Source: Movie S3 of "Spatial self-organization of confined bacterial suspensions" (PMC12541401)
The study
The authors sandwich droplets of motile E. coli (strain W3110) between two flat, oxygen-impermeable glass plates 130 µm apart, so oxygen enters only at the air-liquid interface around the droplet perimeter. The buffer holds only nonmetabolized salts, so cells do not proliferate. They start uniformly dispersed, and the authors follow their distribution and motility.

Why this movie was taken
It is a high-magnification view of a concentrated droplet, covering part of its inner region ("core") and outer ring ("annulus"). Cells constitutively express green fluorescent protein; the movie is greyscale, with cells apparently bright (probably confocal fluorescence). Methods give a 20× objective and a roughly 10 µm optical slice for flow imaging; the text places such imaging 30 µm above the bottom glass. Single panel; printed clock 0 to 51.29 s, about 0.11 s per distinct frame; its zero may not be the experiment's start. Scale bar 50 µm. Unsure: the caption says small droplet but cites a figure panel of a large one (radius 3.4 mm).

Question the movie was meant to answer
How do the bacteria move in different parts of the droplet?

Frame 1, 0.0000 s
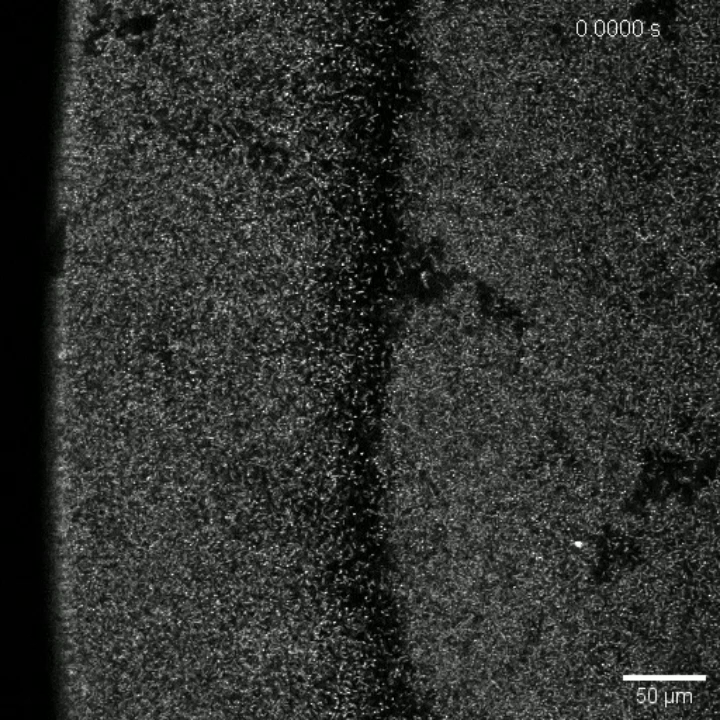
A dense suspension of E. coli is probably consuming oxygen faster than it can diffuse in from the droplet's rim. Each cell swims by rotating flagella whose motors run on the proton motive force. In other work, E. coli in nutrient-free buffer sustains that force by respiring internal reserves, and swimming stops abruptly once oxygen runs out [PMC5823856]. E. coli also senses oxygen and energy state, notably through the receptors Aer and Tsr, and biases its tumbling to climb oxygen gradients. Because cells do not proliferate here, density differences must come from redistribution. The movie tests whether motility differs with distance from the air.

The population has already separated by the first frame. GFP-labelled cells fill an annulus reaching roughly 150–170 µm inward from what is probably the air-liquid interface. Next comes a strip about 30–50 µm wide where cells are scarce, then a dense core. Density falls gradually on the annulus side but jumps abruptly at the core, as expected if motile cells left the strip toward oxygen while anoxic core cells stalled in place. Another movie of this study, of a small droplet, fits this: its oxygen signal is lowest at the cell-poor ring.

Ragged cell-poor gaps in the core could persist if little swimming mixes them. A similar gap lies near the rim and a faint oblique streak crosses the annulus, so bodies that exclude cells are an alternative. A still image cannot show who swims; the next frames must.

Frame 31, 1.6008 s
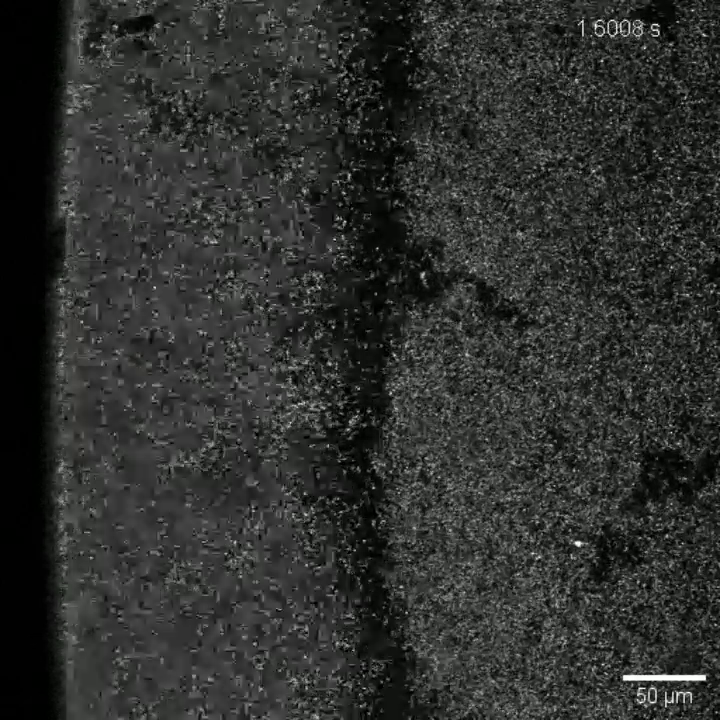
The annulus is actively swimming while the core is nearly immotile. Annulus cells lose over three-quarters of their fine pattern within about 0.1 s and all of it by 1.6 s, as expected for cells that each move about a body length in that time. The smearing there is video compression failing on fast motion, not loss of cells. In other work E. coli swims at about 30 µm/s in oxygenated, nutrient-free buffer [PMC5823856], enough for this turnover. Neighbouring cells may also be carrying each other in collective flow, but individual paths cannot be followed here. Only the outermost 5 µm or so keeps fixed bright spots, probably cells trapped at the air-liquid interface.

The core keeps its edge, its ragged gaps and its bright clump in place, yet its fine pattern loses about half its match in 1–2 s. Most core cells are therefore not stuck to the glass or jammed; they probably jiggle by Brownian motion, roughly ten times slower than swimming renews the annulus. This pattern memory rises continuously across the depleted strip and reaches the core's level at its edge. That edge probably marks where oxygen becomes too low to sustain the proton motive force and turn flagella, although oxygen is not measured here.

The dark patch near the rim and the oblique streak stay in the annulus despite swimming all around them, so such gaps need not mean that nearby cells are immobile.

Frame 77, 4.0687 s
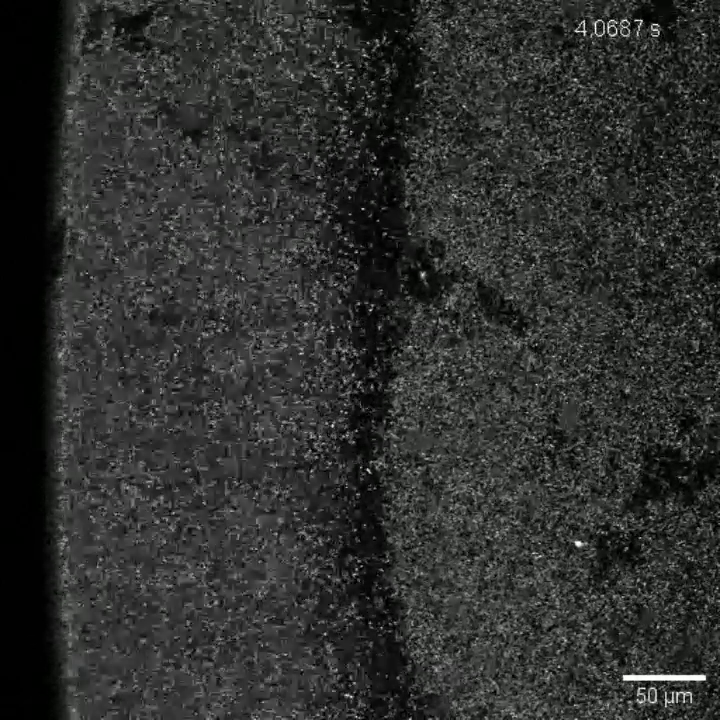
The annulus swimmers keep stirring their own layer, while the core stays almost still. The inner edge of the annulus is mobile and reshapes within about half a second. A cell-poor indentation midway along the edge, still open at about 2.5 s, has filled by 4.07 s. Just below the core's notch, swimmers now reach about 10 µm farther into the strip than usual, and scattered cells also reach inward toward the top. The core's edge, gaps and bright clump hardly move, so motility still falls off across the strip.

The fluctuating edge probably reflects swimmers entering low-oxygen fluid and turning back by energy taxis, or being carried there by collective flow; single trajectories are not resolved. The cell-poor strip thus appears to be maintained while cells keep moving at its border.

The annulus cells mix freely around two features they do not fill: the dark patch near the rim, about 45 µm long and sharply bounded, and an oblique, zigzag streak about 100 µm long farther inward. Swimming would probably fill an ordinary gap this narrow within a few seconds. Both are therefore probably bodies that exclude cells, such as nonfluorescent debris or aggregate, though swimmers passing in front of the streak or through it blur it in single frames.

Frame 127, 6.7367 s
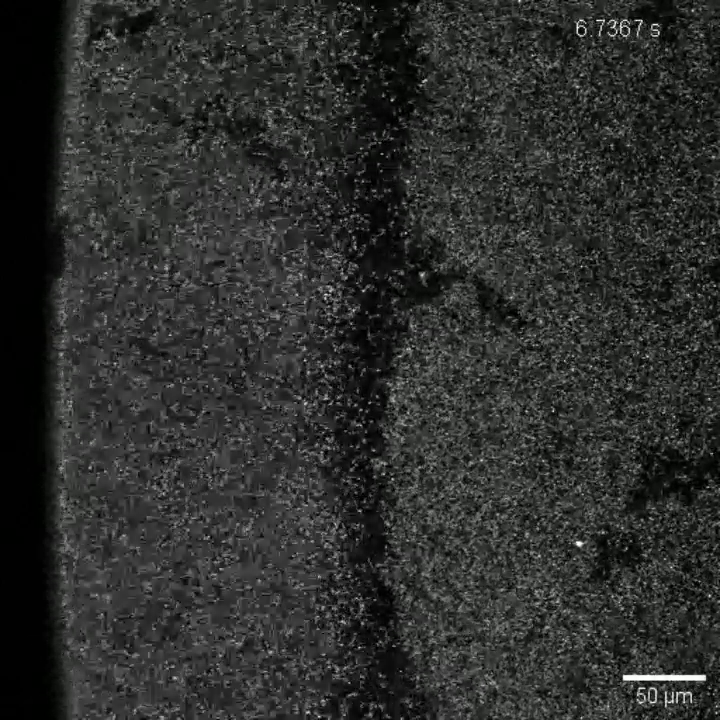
The motility pattern is holding steady: annulus cells keep exchanging places within fractions of a second, while core cells only jiggle around a fixed bright clump. Core gaps keep their positions, with only slight changes at their borders that could be Brownian motion, weak flow or compression.

At the annulus's inner edge, cell incursions into the depleted strip are temporary. The scattered cells that reached inward near the top at 4.07 s have largely cleared by 6.74 s. The incursion below the core's notch has weakened at its first site while cells gather farther along the edge, away from the notch. It may be travelling along the edge, as a swirl or sideways drift would carry it, though two separate incursions could look alike. This exchange fits swimmers turning back toward oxygen or being carried by flow; it does not show the strip filling or the core being recruited.

The patch near the rim stays in place, and the oblique streak is now more distinct without leaving its neighbourhood. Strong flow would carry both away if they were simply pockets of cell-poor fluid, which supports the idea that they exclude cells.

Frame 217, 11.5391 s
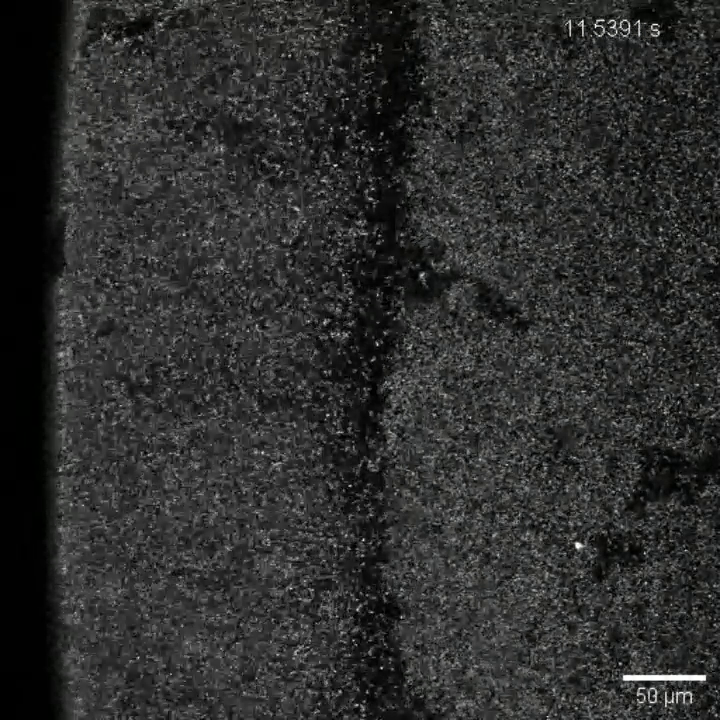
Active swimming in the annulus keeps mixing its cells without recruiting the core, so the difference in motility persists through 11.54 s. Swimmers make a large incursion into the depleted strip well below the core's notch: it peaks near 9.2 s, narrowing the strip there by about 11 µm, and then eases. It follows the earlier incursion nearer the notch and lies some 60 µm farther along, which suggests drift along the edge at roughly 12 µm/s, within reach of swimming or collective flow. Meanwhile the edge thins toward the top near 8 s, and by 11.5 s cells reach inward just above the notch. These exchanges do not add up to a steady advance.

The core, only tens of micrometres beyond that edge, keeps its border, its gaps and even a small bright spot inside the border notch nearly fixed. Any flow driven by the annulus is therefore too weak there to visibly shear or carry the core cells. Drag from the nearby plates probably helps confine the stirring.

The oblique streak looks more diffuse in this frame as swimmers pass across it, but it has not left. The patch near the rim also remains.

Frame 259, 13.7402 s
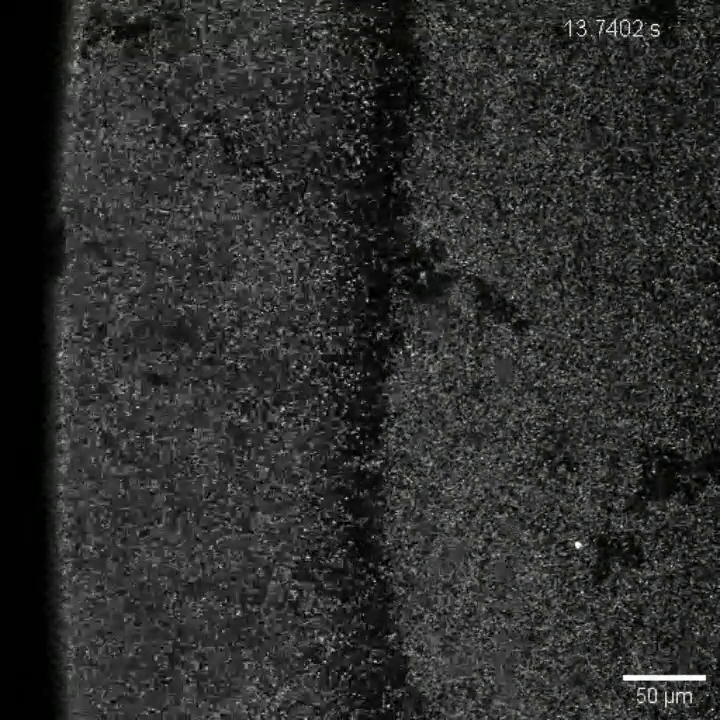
The annulus swimmers keep reshaping their layer and their inner edge. Cells that had reached into the depleted strip just above the core's notch are still there at about 12–13 s and withdraw by 13.74 s, so this incursion lasts only a few seconds, like the others.

The oblique streak is distinct at about 12.3–13.0 s and looks more broken at 13.74 s, but it remains the same zigzag line. Its inner end has begun to bend along the edge toward the level of the notch while its outer part stays in place. A flexible strand held at one end would probably be pushed in this way by the surrounding swimmers or by the flow they drive. Cell-poor fluid drawn out of the strip would instead be mixed away within seconds. What the strand is made of is not shown.

The core's notch, gaps and bright clump stay fixed throughout, so this stirring still stops at the core edge. The rim patch also persists.

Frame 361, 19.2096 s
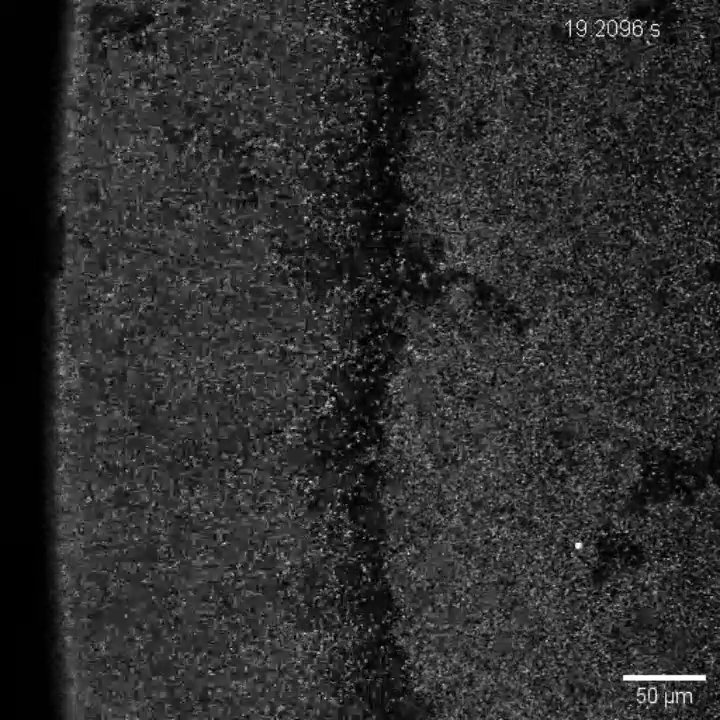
The annulus swimmers are still exchanging cells with the depleted strip, now opposite the mouth of the core's notch. By 19.21 s a cell-poor bay up to about 20 µm deep opens from the strip into the annulus there, having been absent about a second earlier. Just beside it, cells reach farther into the strip. Paired inward and outward excursions are what collective swirls tens of micrometres wide would probably produce, although independent swimmers turning back could contribute. An earlier bay, near 15.5 s well below the notch, also closed within a couple of seconds.

The oblique streak stays in the annulus but keeps bending: its inner part has swung some 15 µm along the edge toward the notch since the start, while its outer part has hardly moved. The drag of passing swimmers or their flow probably pushes it, so it acts as a crude marker that forces in the annulus can act in one direction for seconds.

Even with cells reaching toward it, the core keeps its notch, gaps and bright clump in place. Brief contact with swimmers or their flow therefore does not visibly mobilize it; too little oxygen probably arrives.

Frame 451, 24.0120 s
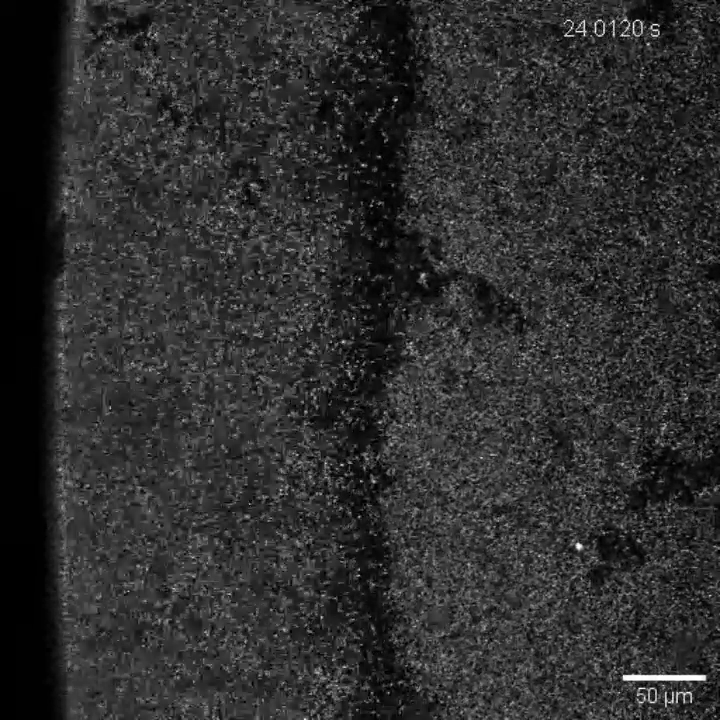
The annulus swimmers quickly close the bay opposite the core's notch, within about a second, but cells thin out again just above it near 21–22 s before filling in by about 23 s. By 24.01 s cells have instead thinned out along the strip toward the top, where scattered swimmers had reached inward earlier. Local excursions thus reverse within seconds and the strip survives, as expected if swimmers keep turning back or being swept back toward oxygenated fluid.

The oblique streak reaches its farthest bend at about 20–22 s, with its inner part some 20 µm from where it began, and has started to swing back by 24.01 s. It breaks into small patches in single frames, probably because swimmers cross it, while its overall zigzag shape persists. A flexible strand tethered near its outer end explains both the bending and the return better than fluid drawn from the strip.

The core's notch, gaps and bright clump hold position, so there is still no visible recruitment of stalled cells.

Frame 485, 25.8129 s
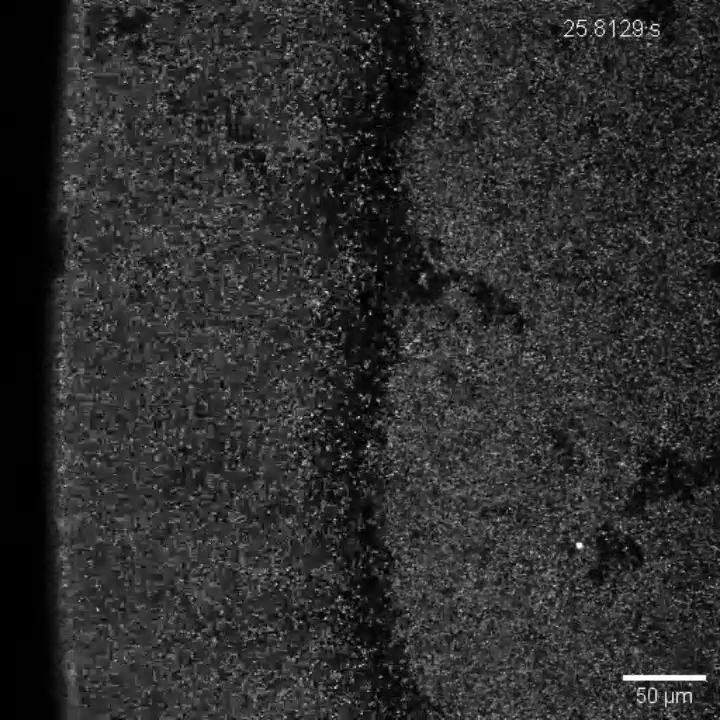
The annulus swimmers open a clear bay in their inner edge just above the core's notch. By 25.5 s the strip has widened there by about 12 µm on average and 20 µm at its deepest, and it remains open at 25.81 s. Toward the top, scattered cells again reach into the strip, where it had been clearer at 24.01 s. As before, cells leave one stretch of the edge while others enter the strip elsewhere, which fits local swirls but would also fit independent swimmers turning back. The flow itself is not traced, and cells leaving the thin optical slice could look similar.

The oblique streak continues to swing back toward its earlier line. The bay opens close to its inner end, so the two appear to line up; because the streak persists whether or not a bay is open, this is probably coincidence and not inflow from the strip.

The core's notch, gaps and bright clump have not moved although the bay opened close by, so stirring still stops at the core edge. The rim patch also persists.

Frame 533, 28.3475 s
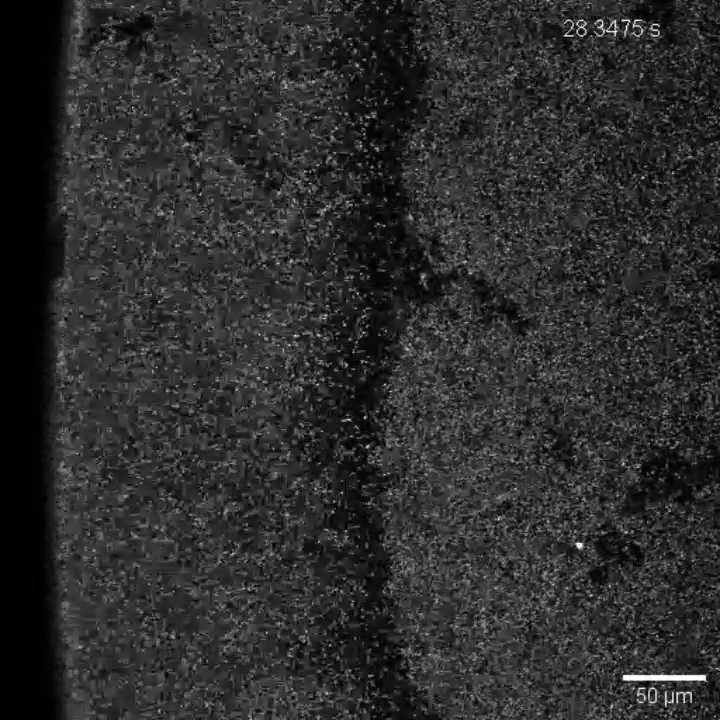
The annulus swimmers refill the bay above the core's notch within about two seconds and even reach farther in than usual there, while the inner edge thins farther along, below the notch. In other work E. coli swims at about 30 µm/s in oxygenated buffer [PMC5823856], so swimming alone could cover these few tens of micrometres, with or without collective flow.

The strip does not fill with stranded cells despite these repeated incursions. Most intruders therefore probably turn back, or are swept back, before low oxygen stops their flagella, though some could leave the thin optical slice.

The oblique streak is still there at 28.35 s, after the bay has closed, which supports a lasting body in the annulus and not fluid drawn from the strip. The core's notch, gaps and bright clump remain in place.

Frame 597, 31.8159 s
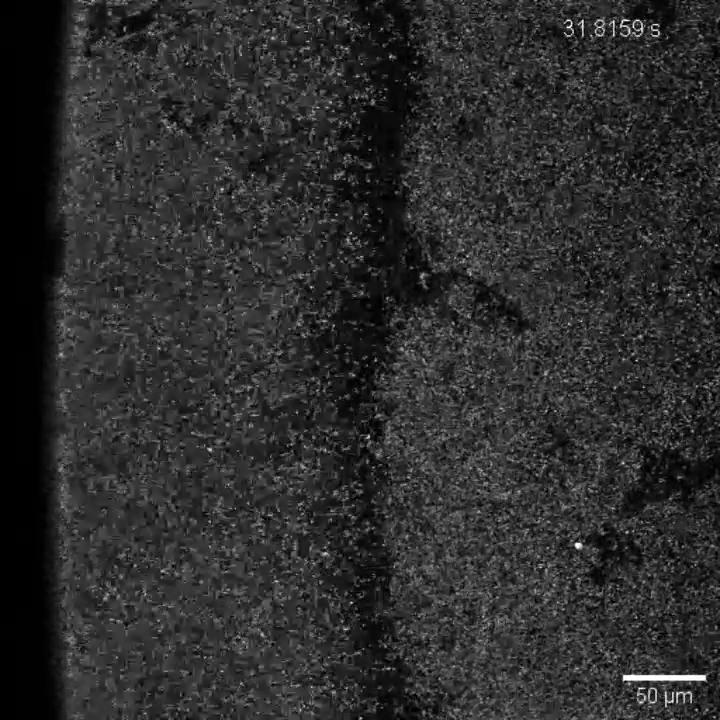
The annulus swimmers keep trading places along their inner edge. A cell-poor bay opens opposite and just below the core's notch by 31.82 s, somewhat farther along the edge than the bay of 19.2 s, while farther below the notch swimmers reach about 7 µm deeper into the strip than usual. The neighbouring inward and outward excursions again suggest swirls, although random fluctuations could also do this.

The oblique streak looks fainter in single frames near 30 s and clearer at 31.82 s, but its zigzag outline stays in one neighbourhood; swimmers crossing it probably cause these changes. The rim patch also stays near the same place.

The core's gaps, notch and bright clump still hold position. The core's fine pattern keeps renewing at a rate that fits diffusion at a few tenths of µm²/s, only about 5 µm in 30 s, so Brownian cells alone could preserve the larger gaps. The narrowest gaps, about 10 µm across, should by now be softening; their persistence hints that something in them excludes cells, as in the annulus.

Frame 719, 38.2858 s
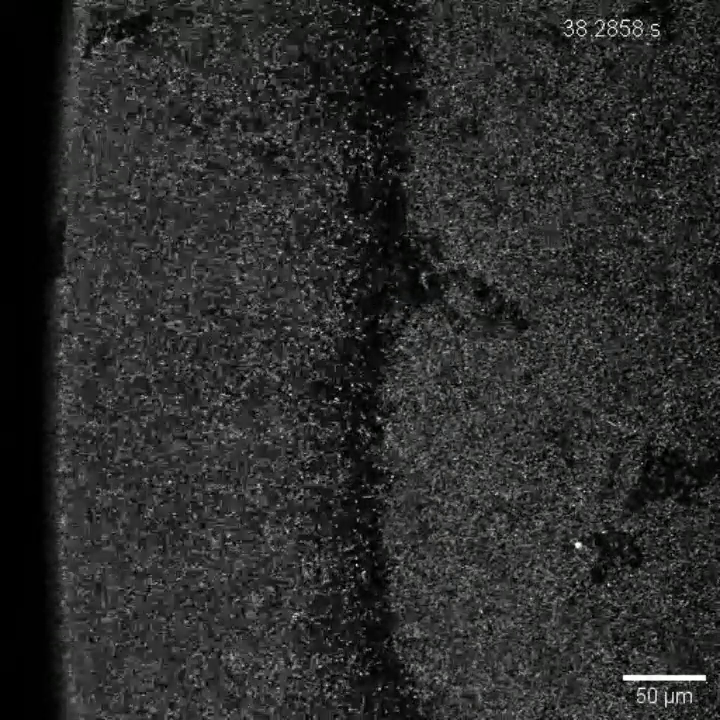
The annulus swimmers again close one opening in their inner edge while others form. The bay opposite the core's notch shrinks by about 34 s. A second, deeper one opens below the notch near 33.95 s and takes two to three seconds to fill. By 38.29 s cells have thinned out toward the top, where the strip widens by about 20 µm along some 80 µm of its edge, the largest opening so far. Sites recur but in no clear order, as expected if swimmer-driven swirls form and decay irregularly, although independent turning-back could contribute.

The oblique streak has swung back close to its starting line and persists, sometimes as small patches, whether the nearest part of the strip is open or closed. It is therefore probably a lasting body that swimmers push around and not an inflow.

The core's clump, notch and gaps stay put. After 38 s beside vigorous stirring, core cells still show no visible recruitment, consistent with their remaining short of oxygen.

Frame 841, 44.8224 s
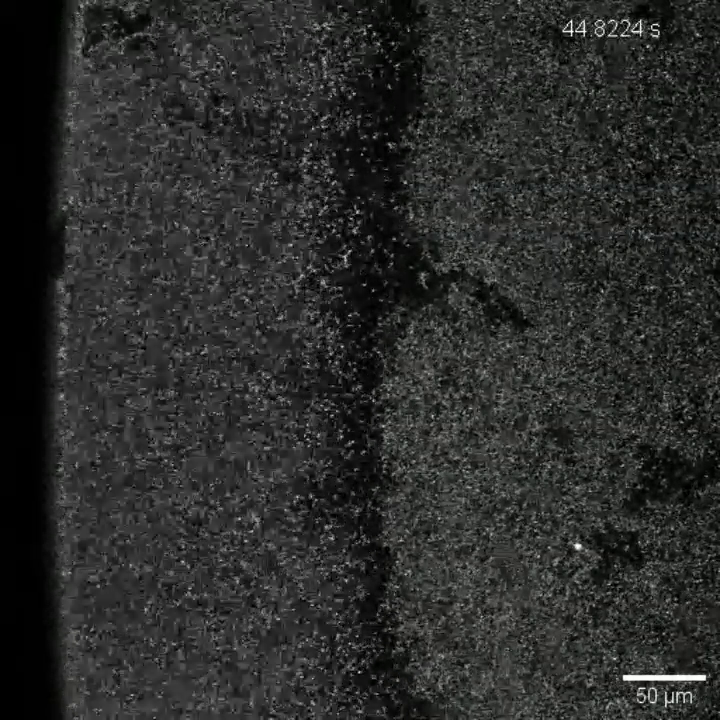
The annulus swimmers refill the wide thinned stretch of their inner edge toward the top. Most of it closes by about 42 s, with a brief reopening near 43 s, so this opening lasted several seconds, longer than the others. By 44.82 s the strip is modestly wider opposite the core's notch and below it. The oblique streak is distinct again from about 43 s, in its original orientation, and the rim patch persists.

The core's notch, main gaps and clump stay put, and its border stays within about 2 µm of where it began. In other work oxygen diffuses in water at about 2000 µm²/s, so it would cross an annulus this wide in roughly 5–10 s. A motility boundary that holds for 45 s therefore suggests that oxygen supply at the rim and respiration by the annulus cells are nearly balanced, leaving too little to restart the core's flagella. Over many minutes the balance can shift: in another movie of this study, of a small droplet, the core slowly shrinks.

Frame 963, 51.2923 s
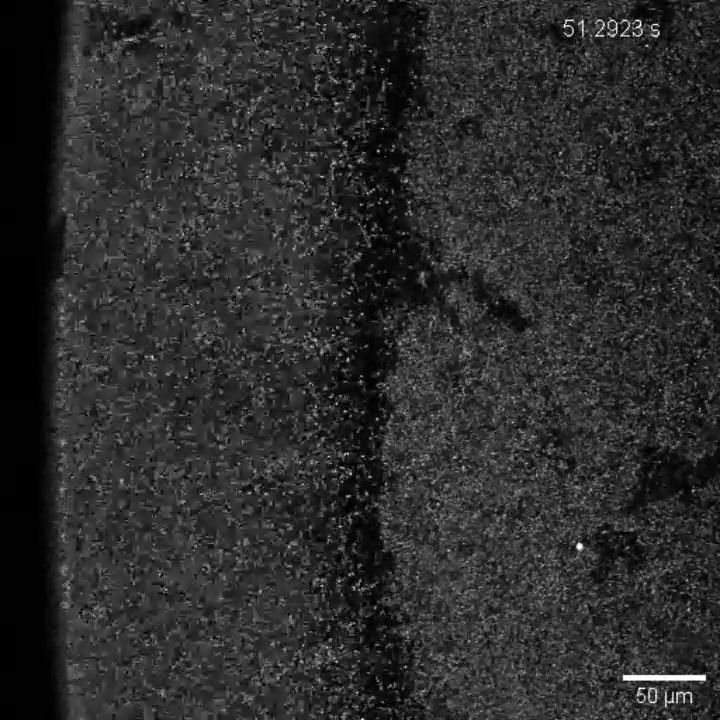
The annulus swimmers keep exchanging with the depleted strip to the end of the movie, without visibly recruiting the core. The bay opposite the core's notch is widest at about 46–47 s, shrinks by 48 s and has closed by 49.8 s. By 51.29 s scattered cells reach into the strip along much of its length, yet it stays cell-poor. The oblique streak passes close to the strip around 45.9 s and is hard to see in the last frame, but fragments of it remain in their usual place over the final two seconds; swimmers probably mask it.

The core's notch, main gaps and clump keep their places to within a few micrometres. The gap running inward from the notch looks partly bridged in places, but its overall cell content has not risen, so this is at most a small local rearrangement. Individual core cells do move, slowly, as Brownian motion or weak flow would make them, without renewed swimming. Over 51 s the two states coexist, probably because annulus respiration leaves too little oxygen to power the core's flagella.

